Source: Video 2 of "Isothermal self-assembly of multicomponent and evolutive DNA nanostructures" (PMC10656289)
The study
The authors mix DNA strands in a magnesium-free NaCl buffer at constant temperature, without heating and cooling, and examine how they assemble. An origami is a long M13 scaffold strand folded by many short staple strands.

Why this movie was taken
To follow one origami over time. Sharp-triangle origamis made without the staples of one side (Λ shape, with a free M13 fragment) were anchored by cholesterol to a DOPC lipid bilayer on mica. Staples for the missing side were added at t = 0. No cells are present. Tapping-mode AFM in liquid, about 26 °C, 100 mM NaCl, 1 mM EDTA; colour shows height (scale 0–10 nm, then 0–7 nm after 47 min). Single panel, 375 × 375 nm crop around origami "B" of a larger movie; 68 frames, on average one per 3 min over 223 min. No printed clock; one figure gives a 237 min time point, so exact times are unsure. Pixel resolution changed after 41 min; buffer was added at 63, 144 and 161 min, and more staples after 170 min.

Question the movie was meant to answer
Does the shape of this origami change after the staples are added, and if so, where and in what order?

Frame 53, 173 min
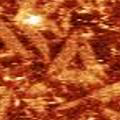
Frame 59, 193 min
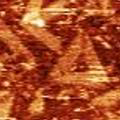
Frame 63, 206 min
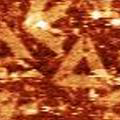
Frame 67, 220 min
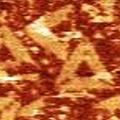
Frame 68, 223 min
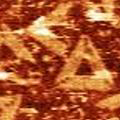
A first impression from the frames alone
The seam appears as a row of small holes, like a ladder of separate bridges. Seen: at 196-210 min the dark slit is broken into two or more dark spots in line, separated by raised DNA, and the spots differ from scan to scan. Earlier the seam was either one slit or one bridge with a single tip hole. Inference: the raised rungs may be individual staple bridges, or small groups of them, occupied in different combinations. If so, single-bridge exchange is being imaged within one origami. Noise and interpolation at this pixel size could also break a slit into spots.

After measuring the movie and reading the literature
Row of holes is the seam's designed pattern
The row of small holes where two sides of a DNA triangle join is real in most late scans and matches holes the authors show at the corners of finished triangles; it varies more between scans than a simple noise model predicts, but nothing shows that single links are swapping.

A sharp-triangle origami is three trapezoids joined at corner seams by a few short bridging staples. Here one side folds from loose scaffold, and its last seam, at the tip, closes late. The first reader saw that seam as a row of holes at 196-210 min and suspected single bridges coming and going.

The deciding tests for exchange, trace against retrace and leaving out one bridging staple, cannot be run on this movie. What can be tested is whether the holes are real and where they sit.

They are real in most late scans. After registering the triangle, both inner holes, near 33 and 48 nm from the centre, are present in 5 of 9 scans in the crop and 7 of 9 in native-resolution Movie 1. Plain DNA shows that pair in 0-1 of 9. Two or more spots alone proves little, since plain arms give them in 2-6 of 9. The late tip seam also follows the profile of the bottom-left seam, which was folded before the movie (mean correlation 0.36, 0 of 3000 shifts as high).

The ladder is what a finished seam looks like. Supplementary Fig. 19 draws four links per seam. Supplementary Fig. 10 shows rows of round holes at the corners of annealed triangles, and Fig. 1d shows the same on one assembled at constant temperature. Averages of origamis C and D show it too, although scan by scan it is weak: 1 of 5 in C, and 3 of 13 in D against 2 of 13 on plain DNA. That each rung is one staple remains inference from spacing.

Exchange of single bridges is open but not shown. The number of holes varies more than a fixed ladder with the old seam's noise predicts (p=0.001), and the 48 nm hole is in 0 of 7 scans at f53-59 but 5 of 9 later. Against this, deviations show no memory between scans (p=0.57). The newly folded side has no cholesterol anchor, so a noisier tip could do the same. With one origami and nine scans about three minutes apart I cannot separate these.

The clearest change is earlier: the tip seam rises at frame 53, about 173 min, while the old seam does not. More staples were added after 170 min; whether that caused it is untested.

Weak vertex bridges are known from guanidinium denaturation. The pattern itself is displayed in the source paper, without comment in the passages I read. What remains new is a small, unexplained variability in one seam. Interest is low.

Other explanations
1. Single-bridge exchange on top of the designed ladder: about 12%. For: hole-count spread exceeds the bottom-left noise model (p=0.001), the 44-51 nm hole goes from 0 of 7 frames (f53-59) to 5 of 9 (f60-68), f61 has none. Against: no persistence between scans (p=0.57), which fast exchange could also give; no trace/retrace or staple omission. Not excluded, not shown. 
2. Noise or interpolation as the whole account: about 5%. For: two or more spots are common on plain arms (2-6 of 9). Against: both holes at fixed places in 7 of 9 native scans, against 0-1 of 9 on arms in the crop (arms were not measured at native resolution). 
3. Scan-line artefact: under 2%; same pattern along seams in three directions. 
4. Incomplete folding with random gaps: about 5% as the main cause; positions are not random.
Rival 1 can hold together with the main explanation, so these do not sum to 100%.

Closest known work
Source PMC10656289 (opened): Fig. 1d, Supplementary Figs. 10 and 19 show the ladder and its design; left as new is only its appearance over time in one origami. PMC9163702 (opened, passages), nearest other paper: AFM of the origami triangle; vertices are most sensitive, attributed to the bridging staples being the shortest in the design with low melting temperatures. Same: weak vertex bridges. Differs: guanidinium denaturation of ensembles, no time course of one seam. PMC7229852 (opened, passages): simulated triangle lacking staples at a seam within a trapezoid; not the vertex seam. PMC6271098 (opened, passages): AFM review, no seam passage found. PMC7496922 and PMC8399889: opening of abstract only.

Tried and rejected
My first native-pixel check covered only six frames that already looked laddered; redone on all nine it is 7 of 9. Trough counts alone are not specific. Persistence: none (p=0.57). Fixed ladder plus noise: mean fits, spread does not (p=0.001). The 52 nm rung is not securely resolved. Two-hole test does not separate seam from arm in D (3 of 13 against 2 of 13). The earlier change-point t was picked as the best of many, so a shuffle test was added (0 of 2000). Not possible here: raw height data, trace against retrace, staple omission. A check failed on import; a check was empty.

